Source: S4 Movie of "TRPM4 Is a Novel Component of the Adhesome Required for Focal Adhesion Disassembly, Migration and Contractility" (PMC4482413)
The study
The authors study TRPM4, a calcium-activated channel that conducts monovalent cations, in cultured cells, in mouse skin and in zebrafish larvae. In the zebrafish part they wound the tail and compare untreated larvae, larvae given the solvent DMSO, and larvae given the TRPM4 inhibitor 9-phenanthrol.

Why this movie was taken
It is the solvent control. A wild-type (Tübingen) larva was kept in 0.1% DMSO for 4 h from 72 h post-fertilization, then at 76 h anaesthetised with tricaine, mounted in 1% low-melting agarose and wounded in the tail with a 0.125 mm dissection needle. Single panel, greyscale transmitted light, no fluorescent marker. The methods state one image every 2 min for 30 min, but the file has 26 frames, more than that schedule gives, so the true frame interval is unsure. The first and last frames show no clock or scale bar, and the delay between wounding and the first frame is not stated.

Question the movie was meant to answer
What happens to the wound and the tail around it over time in a solvent-treated larva?

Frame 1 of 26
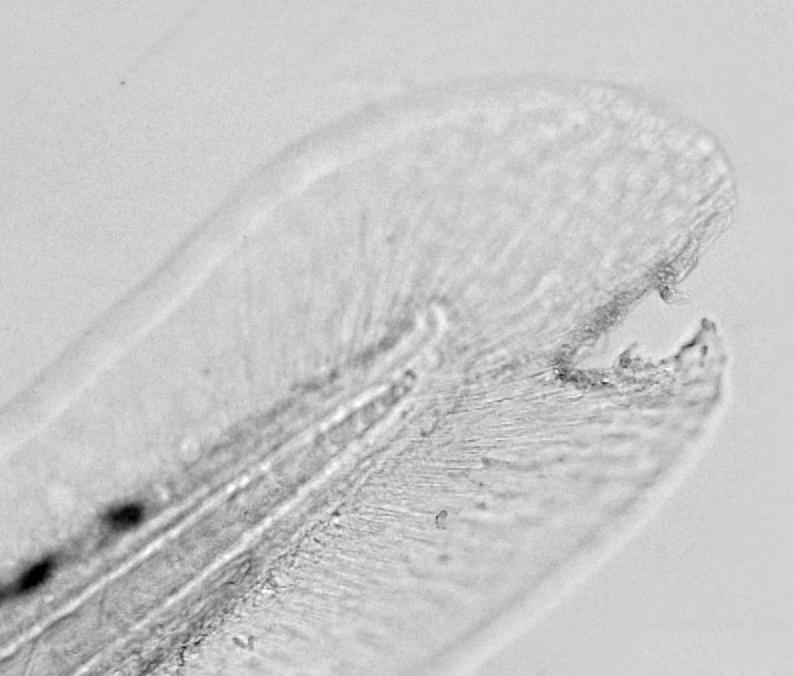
The caudal fin fold of this 76 h larva is a thin flap of skin: two sheets of epidermis, each two cells thick, back to back over a sparse mesenchymal core. Actinotrichia, stiff collagenous rods, support it and appear as fine striations fanning out from the tail axis. The notochord ends short of the fin margin, and the needle has spared it, splitting only the fold beyond its tip.

In larval fins generally, wounding triggers a calcium rise and osmotic cues from fresh water entering the tissue. Within minutes, actomyosin contraction at the edge and crawling of basal keratinocytes draw the epidermis over the gap. Crawling needs focal adhesions to form and let go, and calcium-activated TRPM4 could link the wound signal to that turnover. This larva has only solvent, so it should show how repair runs with the channel uninhibited.

The wound is still open, a cleft gaping to the outside at the fin margin. Dense, rough tissue rims both lips and the apex, with ragged tags projecting into the gap; these are probably crumpled or contracted epidermis mixed with dying cells. Since the delay after wounding is unknown, some contraction may already have happened. The fold farther away keeps its smooth outline and ordered striations.

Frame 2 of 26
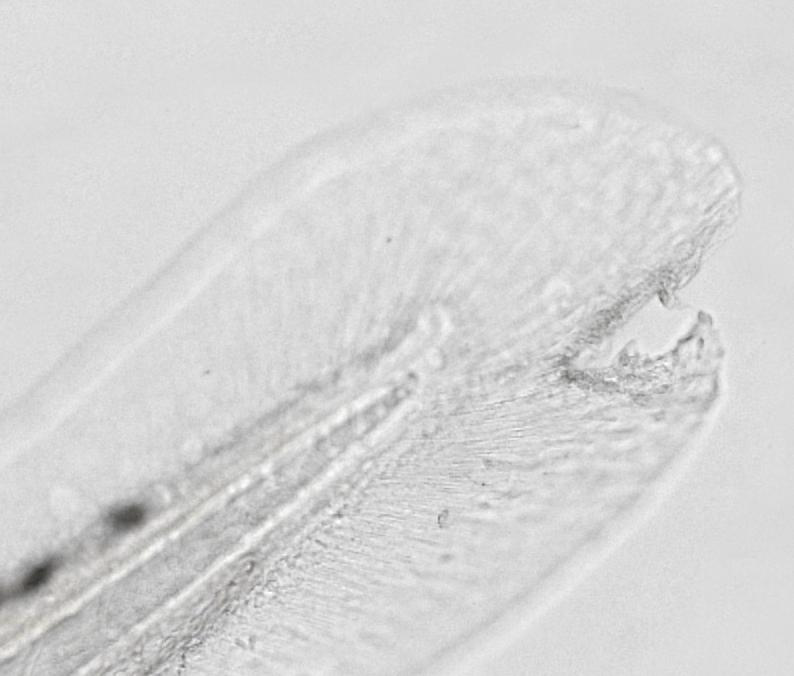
The wound has begun to close by drawing its lips together. The tag on one lip and the tip of the opposite lip sit nearer each other, so the cleft's mouth is about a seventh narrower. The rim, especially on the lip with the pointed tip, looks broader, as if epidermis were bunching up there. Farther away, along most of the fold, its two outer margins have moved very slightly toward each other, so the response may already reach beyond the wound.

Coordinated approach of both lips at this early stage fits actomyosin contraction of the edge cells, perhaps helped by basal keratinocytes crawling in behind, but neither can be seen without a marker. Passive relaxation or tilting of the cut flaps could add to it, and one interval cannot separate these. The apex also shifts slightly outward, but the notochord tip shifts almost as far in the same direction, so this part is mostly a small movement of the whole tail rather than repair.

The melanophores near the axis look paler only because the image is brighter overall, so this is not evidence of pigment movement.

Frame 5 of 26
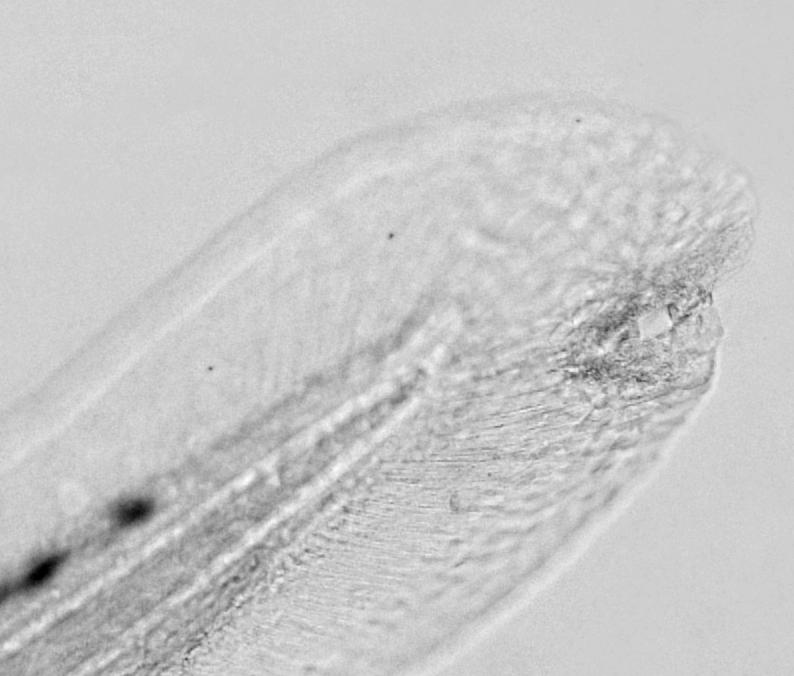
The epidermis has nearly shut the cleft, zipping it from the apex outward while the tags at the mouth converge. Rough tissue fills the inner cleft first, then the tags meet or overlap at the margin, leaving a small clear hole that is still shrinking. Overlapping flaps could look the same, so a true epithelial seal is not shown.

The pull reaches well beyond the edge. Both outer margins draw in, and the fold loses about a tenth of its width level with the notochord tip. The fold beside the wound, smooth earlier, has buckled into waves, and striations near the apex run toward it. The whole tail axis edges toward the wound, the notochord tip slightly more than the melanophores. This weakens passive relaxation as the main cause and favours active traction, probably actomyosin contraction at the edge plus basal keratinocytes crawling inward.

Cobblestone texture now spreads through the lobe on the melanophore side, suggesting compressed or osmotically swollen epidermal cells, though higher contrast and refocusing exaggerate it.

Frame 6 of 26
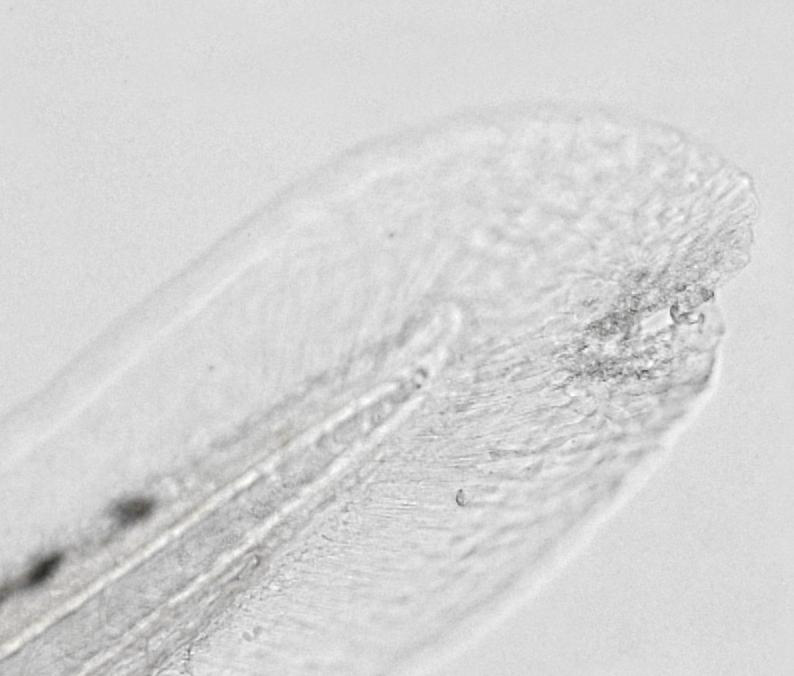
The last hole keeps closing while the skin around it is still being drawn in. The hole narrows from a rounded gap toward a slit lying along the old cleft, as expected if its two sides approach each other faster than its ends do. The lips at the mouth move less than before, but the response is not local: a small rounded body in the fold, on the side of the notochord away from the melanophores, slides several times farther than the axis beside it, and both outer margins edge inward. In fin tears of larvae of the same age, the superficial layer contracts around the wound while basal cells crawl toward it [PMC7721437]; that pairing would suit a closing rim with distant movement, but neither layer can be told apart here.

At the mouth, the ragged tags have become a compact cluster of rounded, sharp-edged bodies that plugs the opening, with a notch still in the margin. These are probably damaged epidermal cells rounding up or being squeezed out, though curled flaps would look similar and the sharper focus makes them stand out.

The buckled waves and the striations converging on the apex persist, so the fold has not relaxed and is probably still under tension.

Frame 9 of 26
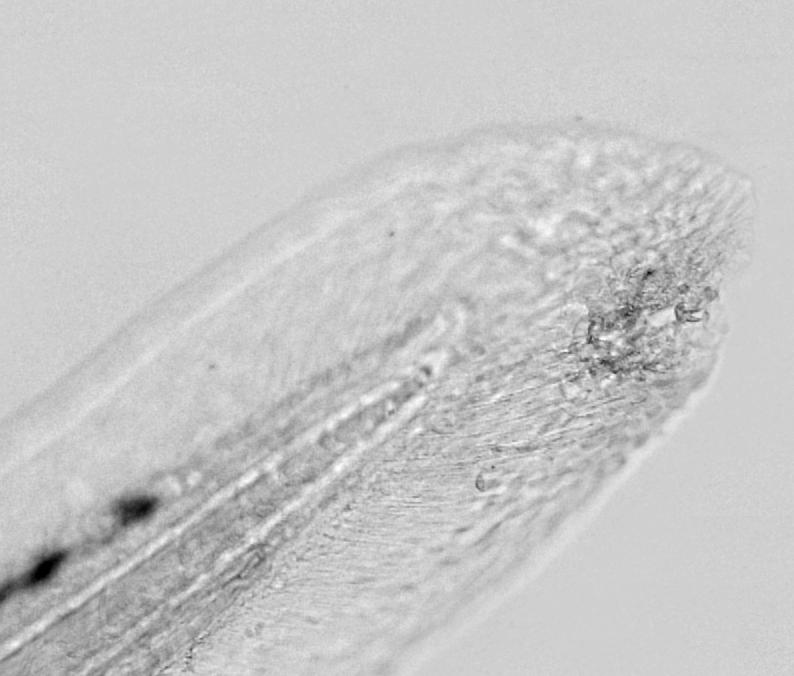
The skin is being hauled toward the wound from far away. The small rounded body in the fold, on the side of the notochord away from the melanophores, moves steadily wound-ward by nearly 2% of the fold's original width per frame. The skin around it moves at a similar pace and both outer margins draw in, while the notochord tip and melanophores move much less. The skin is therefore sliding over the body axis rather than the larva drifting.

At the centre, the hole loses roughly 40% of its area and becomes a narrow slit, and the rough tissue gathers into a tighter knot, with rounded, cell-like bodies around the apex. Striations leading there look straighter, as if under tension.

Sustained, long-range movement suits basal keratinocytes crawling collectively, as reported in other larval fin wounds [PMC7721437], with edge contraction gathering tissue at the centre. Contraction transmitted through the fold could produce the same movement. The coarser cobbling of the lobe on the melanophore side fits compression or swelling, although sharper contrast exaggerates it and the knot's darkness.

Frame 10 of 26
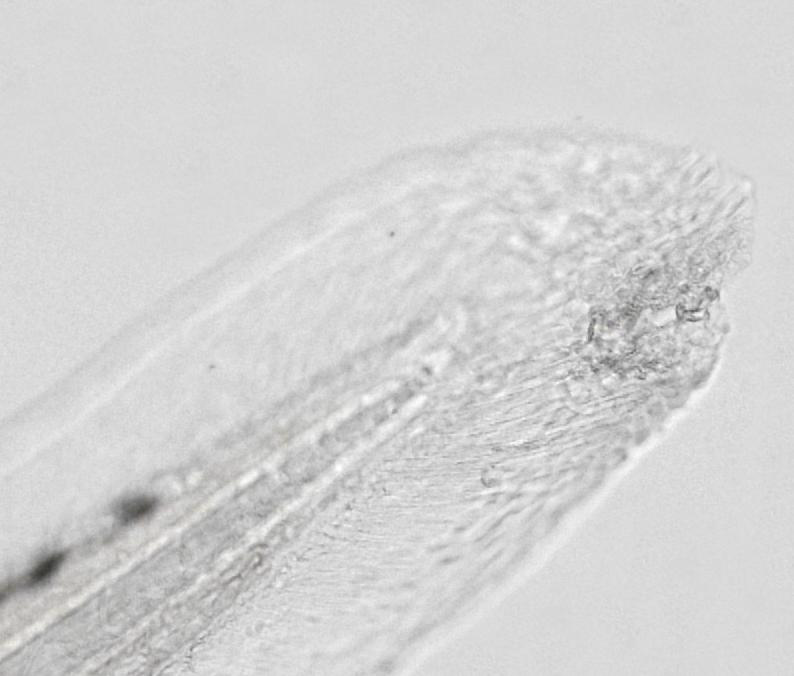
The skin keeps sliding toward the wound at an unchanged pace. The rounded body on the side of the notochord away from the melanophores advances by about the same step as in earlier frames, and both outer margins draw in a little more, while the melanophores and notochord tip hold their places. The fold is therefore still sliding or shortening relative to the body axis, as expected if basal keratinocytes keep crawling or the contracted centre keeps pulling; without a marker, the two cannot be separated.

At the centre, the slit and the cluster of rounded bodies plugging its mouth barely change, and the margin keeps its notch. Tissue is thus still arriving from a distance without visibly sealing the last gap, perhaps because the damaged cells obstruct it.

The knot looks paler and less dense because brightness and focus changed, so this is not clearance of dead cells, and the blurred melanophores do not show pigment dispersal.

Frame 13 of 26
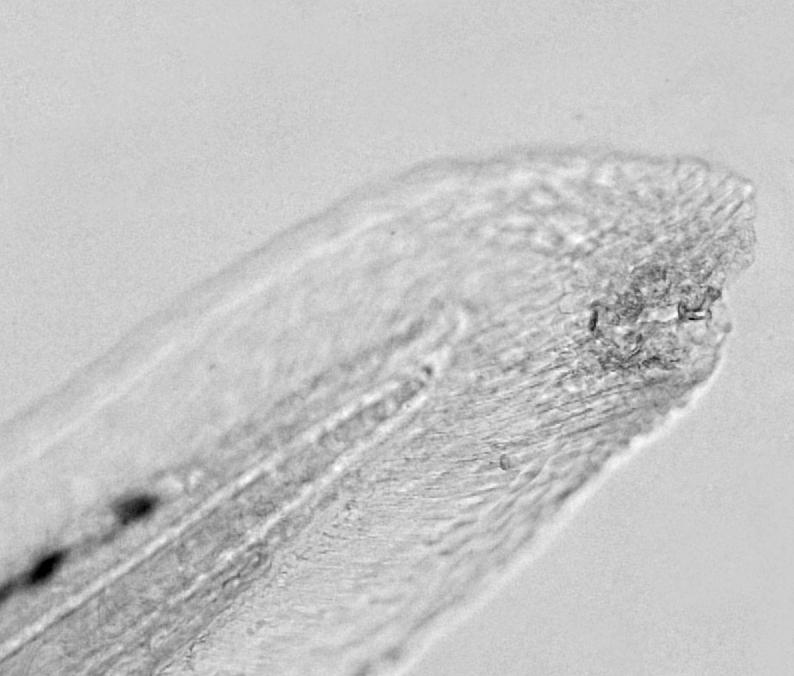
The skin keeps flowing toward the wound at a steady pace, so repair is still pulling on the whole fin fold although the gap itself has almost stopped changing. The rounded body on the side of the notochord away from the melanophores advances by a similar step each frame, and skin in the opposite lobe moves wound-ward about as fast, while the melanophores and notochord tip stay put. The outer margins draw in evenly through the interval, fastest on the melanophore side near the wound, though some curling of the fold out of plane could add to this.

At the centre, the slit becomes a little thinner and the bodies plugging its mouth look flatter. The apex shifts only slightly, toward the melanophore-side lobe, far less than the distant skin. Skin therefore arrives faster than the rim moves, and is probably piling up or thickening around it rather than filling the hole. Steady distant movement beside a near-stalled edge fits continued basal keratinocyte crawling somewhat better than edge contraction alone, but does not prove it. The striations still converge on the wound; their greater darkness, like that of the knot, reflects lower brightness and higher contrast.

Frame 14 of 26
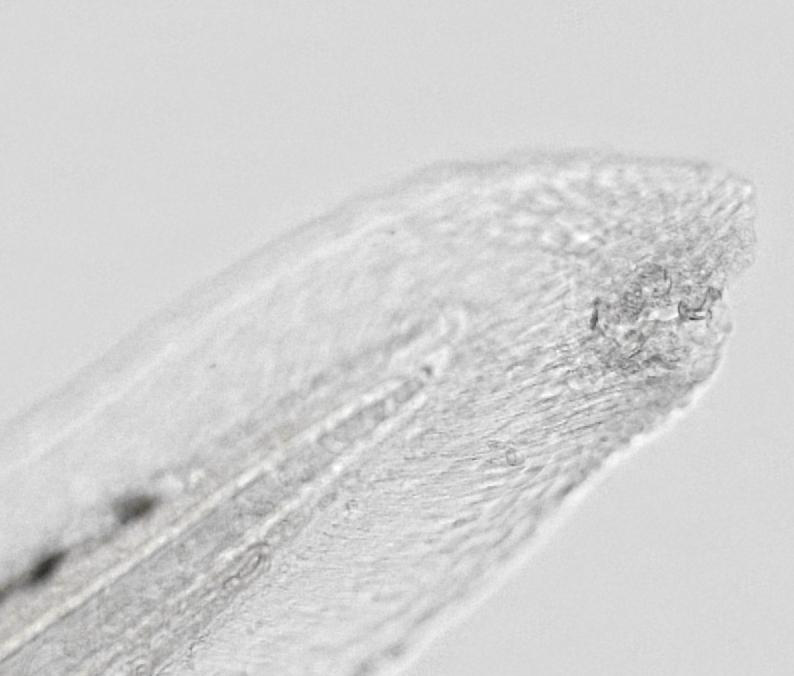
Skin is still arriving from a distance although the wound itself hardly changes. The rounded body on the side of the notochord away from the melanophores takes another wound-ward step as large as its earlier ones; refocusing alters its outline, but the skin of both lobes and both outer margins move the same way, while the melanophores and notochord tip stay in place. The fold is thus being drawn in at an undiminished pace.

At the centre, the slit and the bodies plugging its mouth keep nearly the same shape and the margin keeps its notch, so the last gap is still not visibly sealed. The striations still converge on the apex and the fold stays buckled, so the skin has not sprung back. Tension is probably being held by contracted epidermis at the centre, by continued basal keratinocyte crawling, or by both.

A change in focus and brightness accounts for the paler knot and melanophores and for the looped outline now clearer beside the notochord, so none of these shows cell clearance, pigment movement or new tissue.

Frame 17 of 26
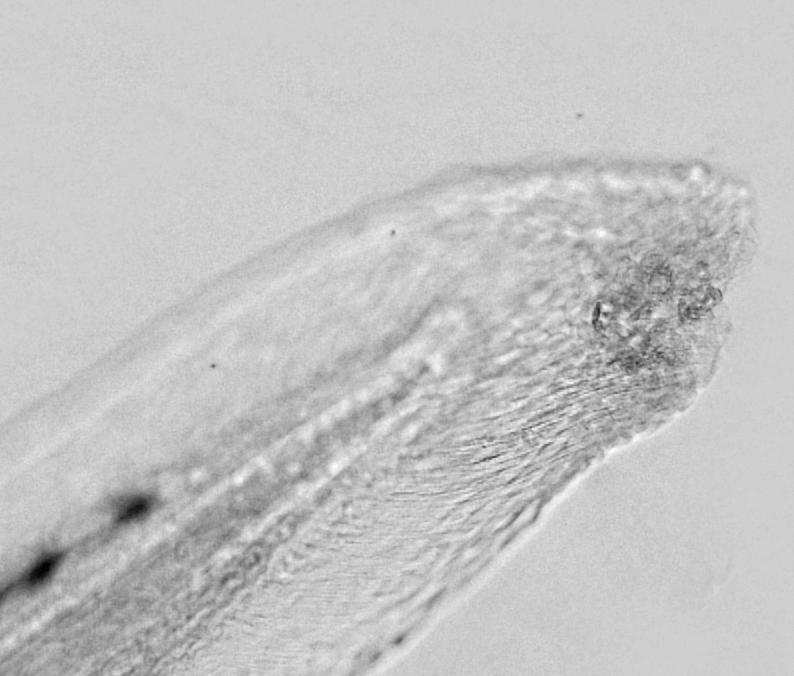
The fold is still being drawn in as fast as before. Skin of the melanophore-side lobe slides wound-ward and its outer margin keeps moving inward at an undiminished pace, while the margin of the other lobe bends inward more sharply near the wound. The fold loses another 5% or so of its original width level with the notochord tip. Striations still run into the knot. Contracted central epidermis, continuing basal keratinocyte crawling, or both could sustain this pull. The rounded body that had moved with the skin is now too indistinct to give a reliable step. The melanophores have begun to slip very slightly headward, opposite to the skin.

At the centre, the slit loses its clear outline as the focal plane shifts, all at once rather than by gradual narrowing. A faint pale streak still lies along its line, between the body at the apex and those at the mouth. Epidermis may be thinning or bridging the gap, but loss of focus alone could blur it, so closure is not shown.

The bodies at the mouth remain, so damaged cells have probably not been cleared; the darker knot and melanophores reflect lower brightness and higher contrast.

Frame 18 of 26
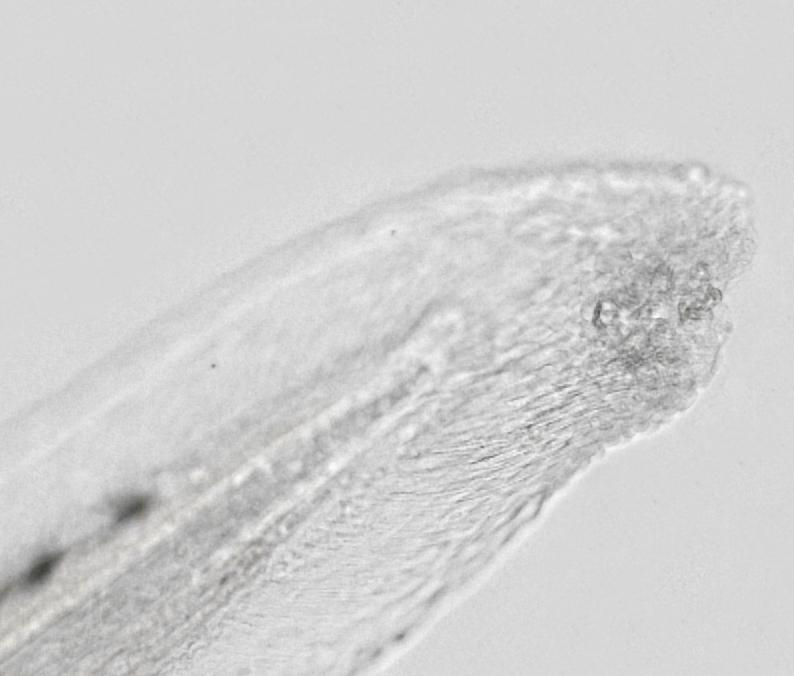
The inward pull on the fold eases here, but does not stop. The outer margins, which had been closing in steadily, move only a trace, while the skin of the melanophore-side lobe and a dark speck near the margin of the other lobe still edge wound-ward. The melanophores meanwhile slip slightly headward, so skin and axis move in opposite directions. Basal keratinocytes still crawling over the fold, or a contracted centre still pulling, could explain the skin; a small slip of the larva in its agarose could explain the axis.

At the wound, a small pale patch is now clearer between the bodies at the apex and those at the mouth, along the line of the old slit. It could be what remains of the gap, a thin spot in its cover or a refractile cell, so a complete seal is unproven. The fold does not spring back: striations still run into the knot and the margin keeps its sharp bend, so the epidermis is probably still under tension.

The bodies at the mouth persist beside the marginal notch, so there is no visible shedding of damaged cells. Higher brightness and refocusing explain the paler knot and melanophores.

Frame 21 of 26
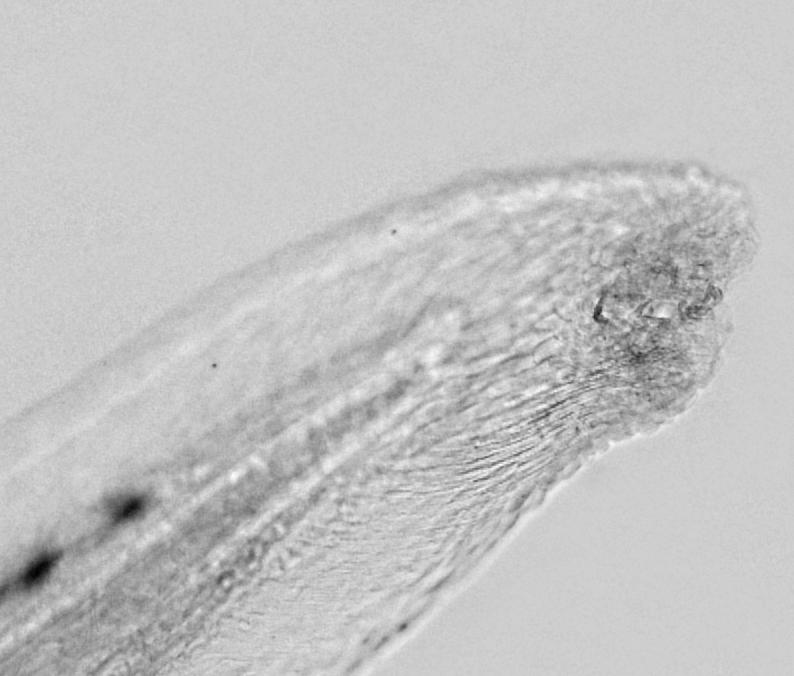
The fin fold is still under traction, and the skin keeps creeping toward the wound from both lobes, though more slowly than during early closure. A dark speck near the margin on the side of the notochord away from the melanophores shifts inward and slightly wound-ward in even small steps, and the skin of the melanophore-side lobe slides wound-ward about twice as far. The melanophores slip slightly headward over the same interval, so skin and axis are separating. Basal keratinocytes that keep crawling, or a contracted centre that keeps pulling, could both move the skin. The striations beside the apex now look like tight, nearly parallel bundles curving into the knot, which fits tension on actinotrichia or wrinkling of the epidermis along the pull, but refocusing accounts for much of their sharpness.

The pale patch between the apex and the mouth persists along the line of the old slit and is now sharply outlined, nearly as pale as the water outside. A residual gap or a thin window is therefore likely, though a refractile cell remains possible. The plug and marginal notch remain, with no visible clearance of damaged cells. Melanophores and knot darken because the image dimmed.

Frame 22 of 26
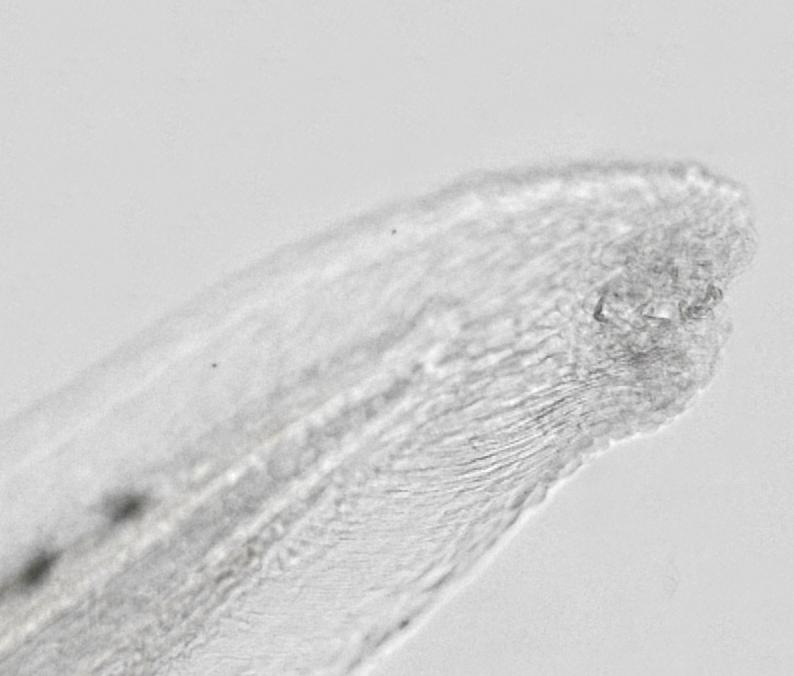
The skin keeps creeping toward the wound in this interval, at the same slow pace. The dark speck near the margin on the side of the notochord away from the melanophores takes another small inward step, and the skin of the melanophore-side lobe slides a little farther wound-ward, while the melanophores slip a trace headward. Basal keratinocytes still crawling or the contracted centre still pulling could each do this.

The wound holds its contracted state and the fold does not relax: the tight striations still curve into the knot and the margin beside it keeps its sharp bend. The pale patch between apex and mouth keeps its place and shape, so a residual gap, thin cover or refractile cell all remain possible, and the plug of probably damaged cells stays uncleared.

Higher brightness makes the melanophores and knot paler, so neither pigment movement nor tissue clearance is shown.

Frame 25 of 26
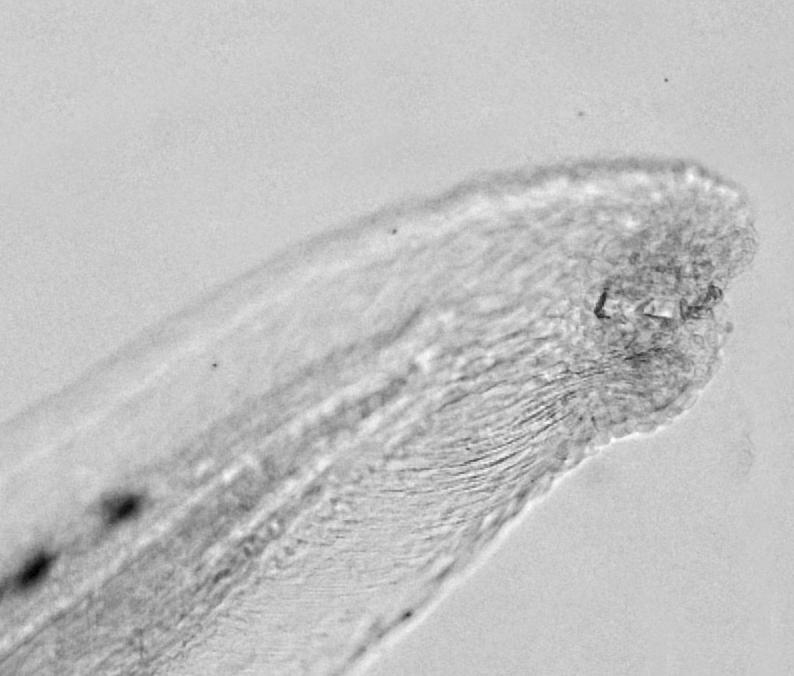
The skin is still creeping toward the wound, so repair has not stopped. The dark speck near the margin on the side of the notochord away from the melanophores moves inward and slightly wound-ward in even steps, and the skin of the melanophore-side lobe keeps sliding wound-ward at about half its earlier pace. The fold's width level with the notochord tip has almost stopped falling, so the skin now moves mainly along the fold rather than narrowing it. The melanophores slip a little farther headward, opposite to the skin. Basal keratinocytes still crawling, or the contracted centre still reeling in the fold, could each move skin this far from the wound.

At the wound itself, the apex, the pale patch and the plug of probably damaged cells keep their arrangement, and the notch remains. Continued supply of tissue is therefore not visibly completing the seal. The striations still curve tightly into the knot, consistent with sustained tension. The beaded cell outlines along the bent margin may be crowded or swollen epidermis, but lower brightness and refocusing sharpen them, and also darken the melanophores and knot.

